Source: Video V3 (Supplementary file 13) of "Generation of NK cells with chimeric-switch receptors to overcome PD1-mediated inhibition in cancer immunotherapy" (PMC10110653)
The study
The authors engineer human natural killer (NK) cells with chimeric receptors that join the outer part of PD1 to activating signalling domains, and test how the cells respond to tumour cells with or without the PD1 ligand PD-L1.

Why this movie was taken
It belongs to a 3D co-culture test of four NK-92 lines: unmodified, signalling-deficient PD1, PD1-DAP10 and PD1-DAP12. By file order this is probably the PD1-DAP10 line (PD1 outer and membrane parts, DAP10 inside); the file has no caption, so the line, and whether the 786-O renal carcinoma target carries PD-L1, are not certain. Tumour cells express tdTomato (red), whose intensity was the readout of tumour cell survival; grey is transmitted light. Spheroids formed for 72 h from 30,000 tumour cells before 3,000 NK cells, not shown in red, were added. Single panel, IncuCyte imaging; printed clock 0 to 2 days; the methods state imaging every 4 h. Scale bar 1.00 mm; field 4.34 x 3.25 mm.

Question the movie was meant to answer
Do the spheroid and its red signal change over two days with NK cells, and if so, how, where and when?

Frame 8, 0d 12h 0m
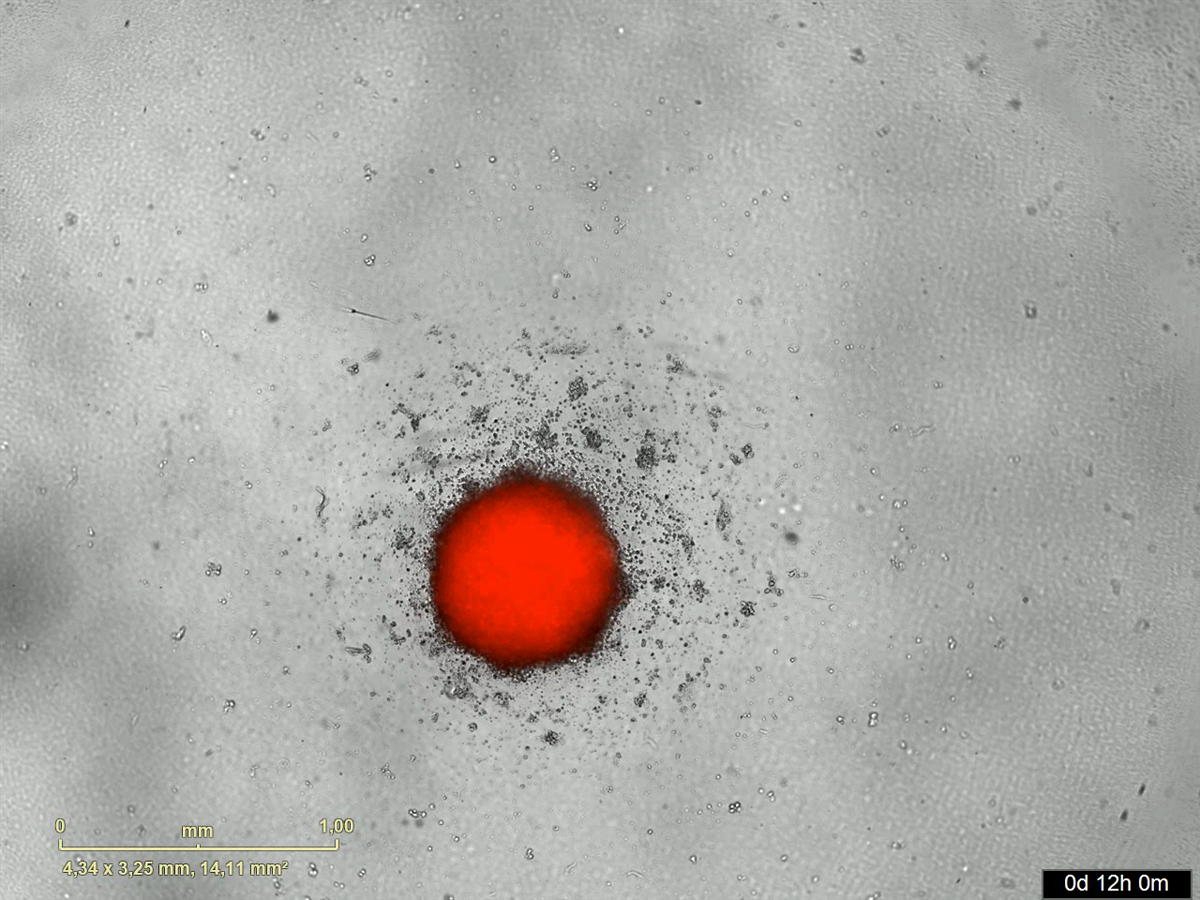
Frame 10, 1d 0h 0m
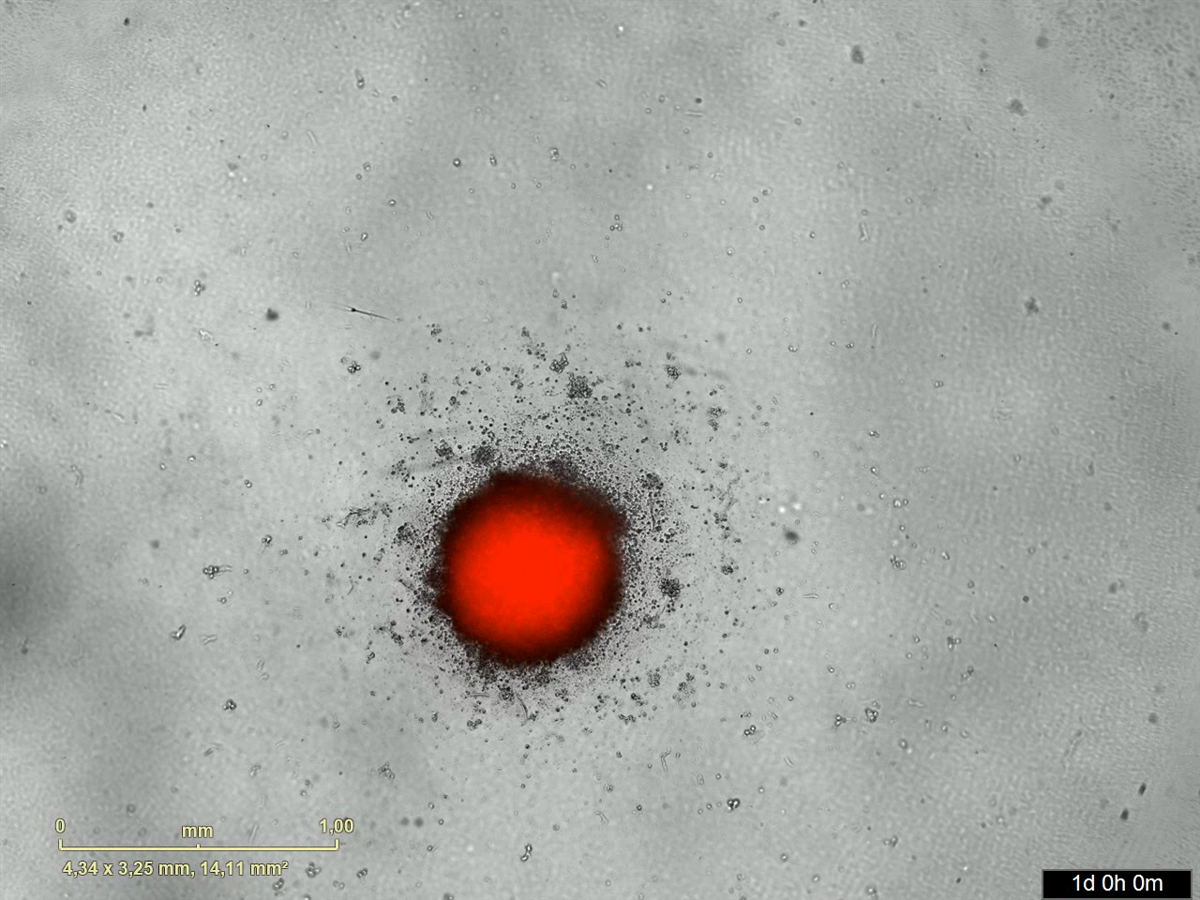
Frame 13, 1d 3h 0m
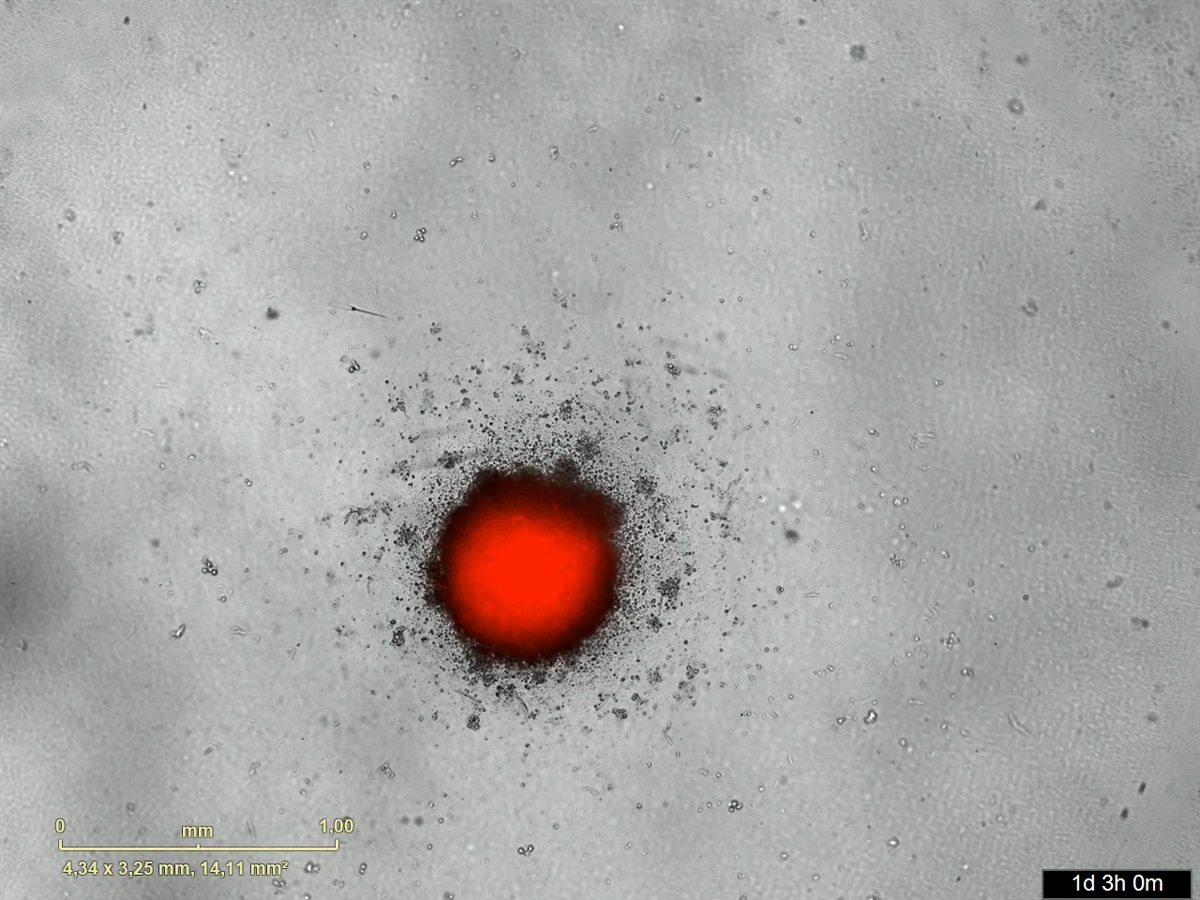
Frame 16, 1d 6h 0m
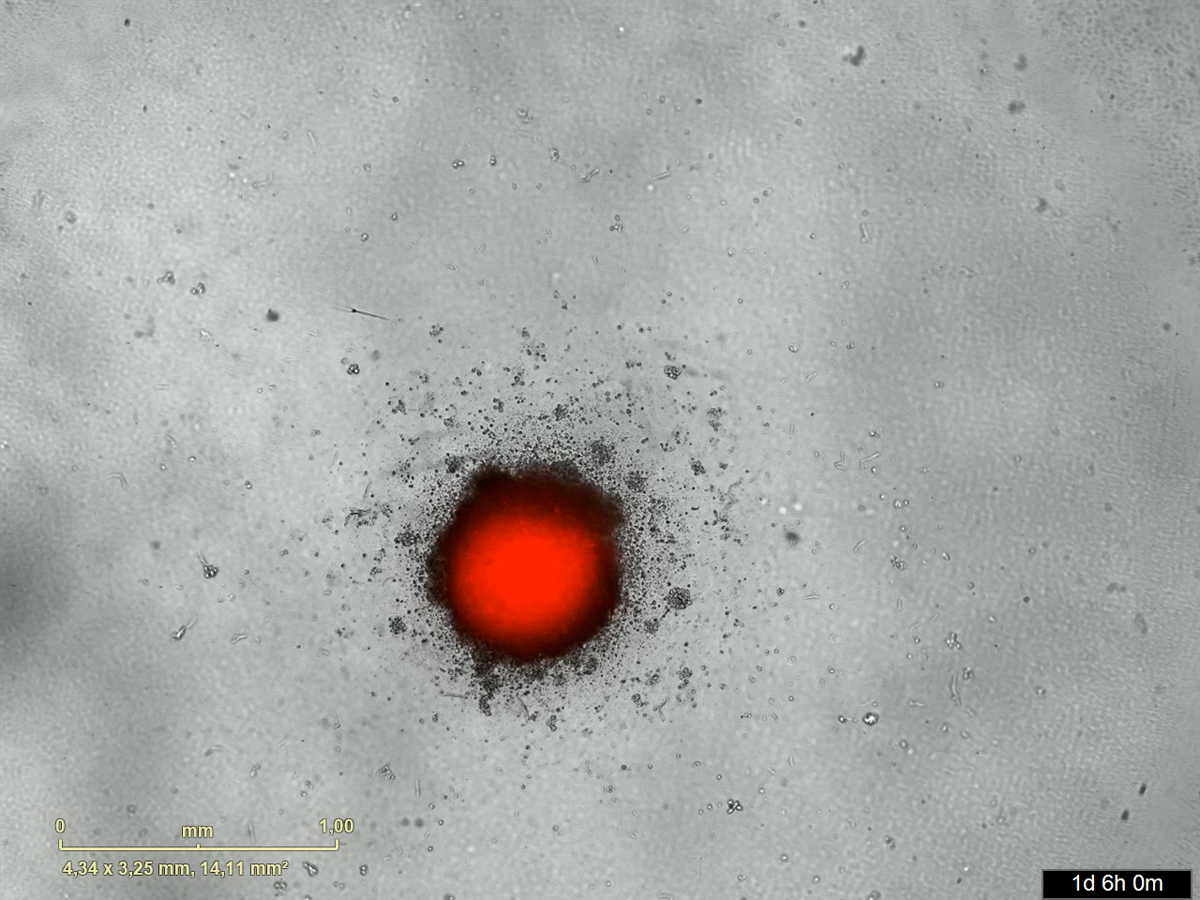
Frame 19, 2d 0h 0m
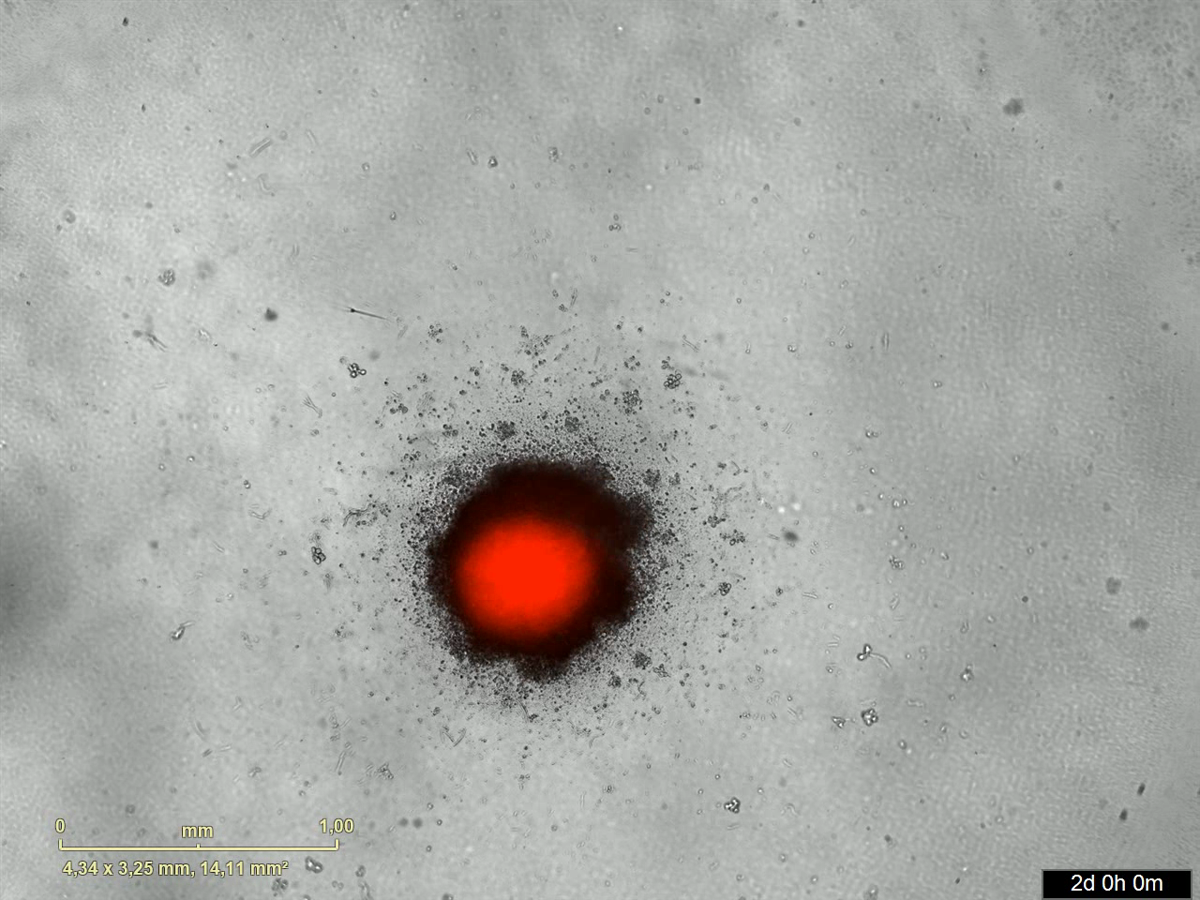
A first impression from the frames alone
The inward loss of tdTomato slows after about 30 h although the remaining target is smaller. From the measurements in the notes, the core diameter falls from 0.62 to 0.54 mm over 12-24 h and to 0.50 mm by 30 h, about 7 µm/h in both intervals. It then falls only to 0.45 mm by 48 h, about 3 µm/h. Treated as a sphere, volume loss per hour drops to roughly a third. A fixed number of NK cells killing at a constant rate should make the border move faster as the surface shrinks, so killing per NK cell seems to fall. Possible causes are granule depletion or exhaustion, corpses blocking access, NK death, a more resistant or hypoxic core, or chimeric receptor down-regulation after engaging PD-L1. Display saturation could also distort the border's speed.

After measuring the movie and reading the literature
Tumour-ball killing slows during the second day
When natural killer cells, probably an engineered line, eat into a glowing ball of kidney cancer cells, the bright core shrinks less than half as fast late on as earlier; the paper's own curve bends the same way, and whether the killers tire or simply run short of reachable targets was not tested.

What cannot be said comes first. No marker of NK function, receptor, death or hypoxia was imaged, so the cause of the slowing is untested. And at the dimmest threshold, which follows the fading shell, the border does not slow (3.5 then 4.4 um/h).

The bright core does slow. At a mid threshold its diameter falls by 6.7 um/h from 12 to 30 h and 2.9 um/h from 30 to 48 h, at 8 of 9 thresholds in the same sense, though weakly at 60. It slows along 35 of 36 rays at threshold 100 but 23 of 36 at 60. The change is gradual, not a break at 30 h. A simulated clipped and blurred sphere shrinking at constant speed does not slow at mid or high thresholds, and hourly imaging gives no faster loss, so clipping, blur and bleaching are unlikely causes.

All four movies slow, including two weak-killing wells that file order suggests are controls (3.00 to 0.00 and 1.74 to -0.86 um/h). Clipped red in the main movie relative to either falls at a constant rate, which suggests shared slowing. The published means say otherwise. Figure 3A's unmodified NK cells show no slowing on PD-L1+ targets (0.69 then 0.93 %/h by my reading), and DAP10 relative to them still slows, 1.94 then 0.97 %/h; relative to PD-L1-negative spheroids, 1.69 then 0.27. DAP12 behaves similarly but less strongly. Six averaged experiments outweigh single clipped wells, so I downgraded shared slowing, while noting that the readings are coarse, error bars wide, and the PD-L1-negative loss itself accelerates late.

The first reader's inference is therefore partly supported. A fixed number of NK cells need not speed up the border if targets or access are limiting. In Fig. 3C absolute loss halves but fractional loss falls only from 2.6 to 1.9 %/h, so fewer remaining targets explain part. In this well fractional core-volume loss halves at thresholds 100-200 but barely changes at 60. Candidates for the rest are the thickening shell (732 to 811 um), a resistant core, granule depletion as known from serial killing, exhaustion as reported for CAR-NK cells on rechallenge, or receptor loss.

The flattening is plotted in the source's Fig. 3C, though not discussed in the text read. What is left is border speed and the apparent fading of PD-L1-dependent loss. Raw unsaturated profiles per well, with fresh NK cells added at 30 h, would test it.

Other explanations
1. NK functional decline (granules, exhaustion), ~35% as a substantial contributor. For: PD-L1-dependent excess loss falls in both engineered lines in the published means; serial killing lowers granzyme B, perforin and cytotoxicity in primary NK cells. Against: KO loss by the same line accelerates late, so NK cells are not generally inert; no marker.
2. Receptor down-regulation after PD-L1 binding, ~15% as main cause. For: fits fading PD-L1-dependent excess with continuing KO loss. Against: probable control wells also slow in the movies; untested.
3. Corpse barrier or limited access, ~35% contributor. For: dark footprint grows 732 to 811 um (main) and 710 to 770 um (probable DAP12) from 12 to 48 h. Against: the two weak-killing wells slow with footprints of 755 to 745 and 693 to 709 um.
4. Resistant or hypoxic core, ~15%. For: an abstract reports 786-O spheroids restrict NK entry through HIF. Against: control borders slow near their starting radius; no marker.
5. Shared culture change or tumour regrowth, ~25% contributor. For: constant clipped-red ratios; control cores grow up to 0.9 um/h late. Against: published controls do not slow; regrowth is smaller than the ~3.7 um/h drop.
6. Clipping or blur, ~10%. For: threshold 45 does not slow, and control movies disagree with published intensity. Against: simulation and published curve.
7. Bleaching or cadence, <5%.

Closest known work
Nearest: PMC10110653 (source, opened): same assay and the same flattening in Fig. 3C as total red. Left as new: border speed of the core, and the calculation that PD-L1-dependent excess loss per remaining red falls after 30 h; neither identifies a cause.
PMC1828617 (opened, passages): IL-2-activated primary NK cells kill about two targets by 4 h and four by 16 h, lose granzyme B and perforin; IL-2 restores killing. Differs: 221 targets, no spheroid.
PMC13648854 (preprint, opened, passages): CAR-NK cells lose killing over repeated tumour challenges with reduced activating receptors, also seen in untransduced NK cells. Same idea of declining NK killing; differs in B7H3 or CD19 receptor, rechallenge design, no border tracking in passages read.
PMC7014796 (opened, passages): CAR-T model, lower dose gives more kills per cell and more exhaustion; T cells, impedance.
PMC12520373 (opened, passages): time-lapse NK killing of spheroids by PI to 51 h; no border slowing in passages read.
PMC12311085 (opened, abstract and methods passages): 786-O spheroids restrict NK infiltration; no border speed.

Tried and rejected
Sharp break at 30 h: rejected. Bleaching from hourly imaging: rejected. Slowing on one side only: rejected at thresholds 100-150, less clear at 60. Clipping or blur as sole cause: rejected in simulation at 100-200. Unique to this well: rejected, 4 of 4 movies. My earlier main explanation, slowing shared by all wells: downgraded because published controls do not slow. Pure first-order loss: not enough at 100-200, nearly enough at 60. Absolute kills per NK cell: not claimed, as engagement, growth and cell density are unknown.

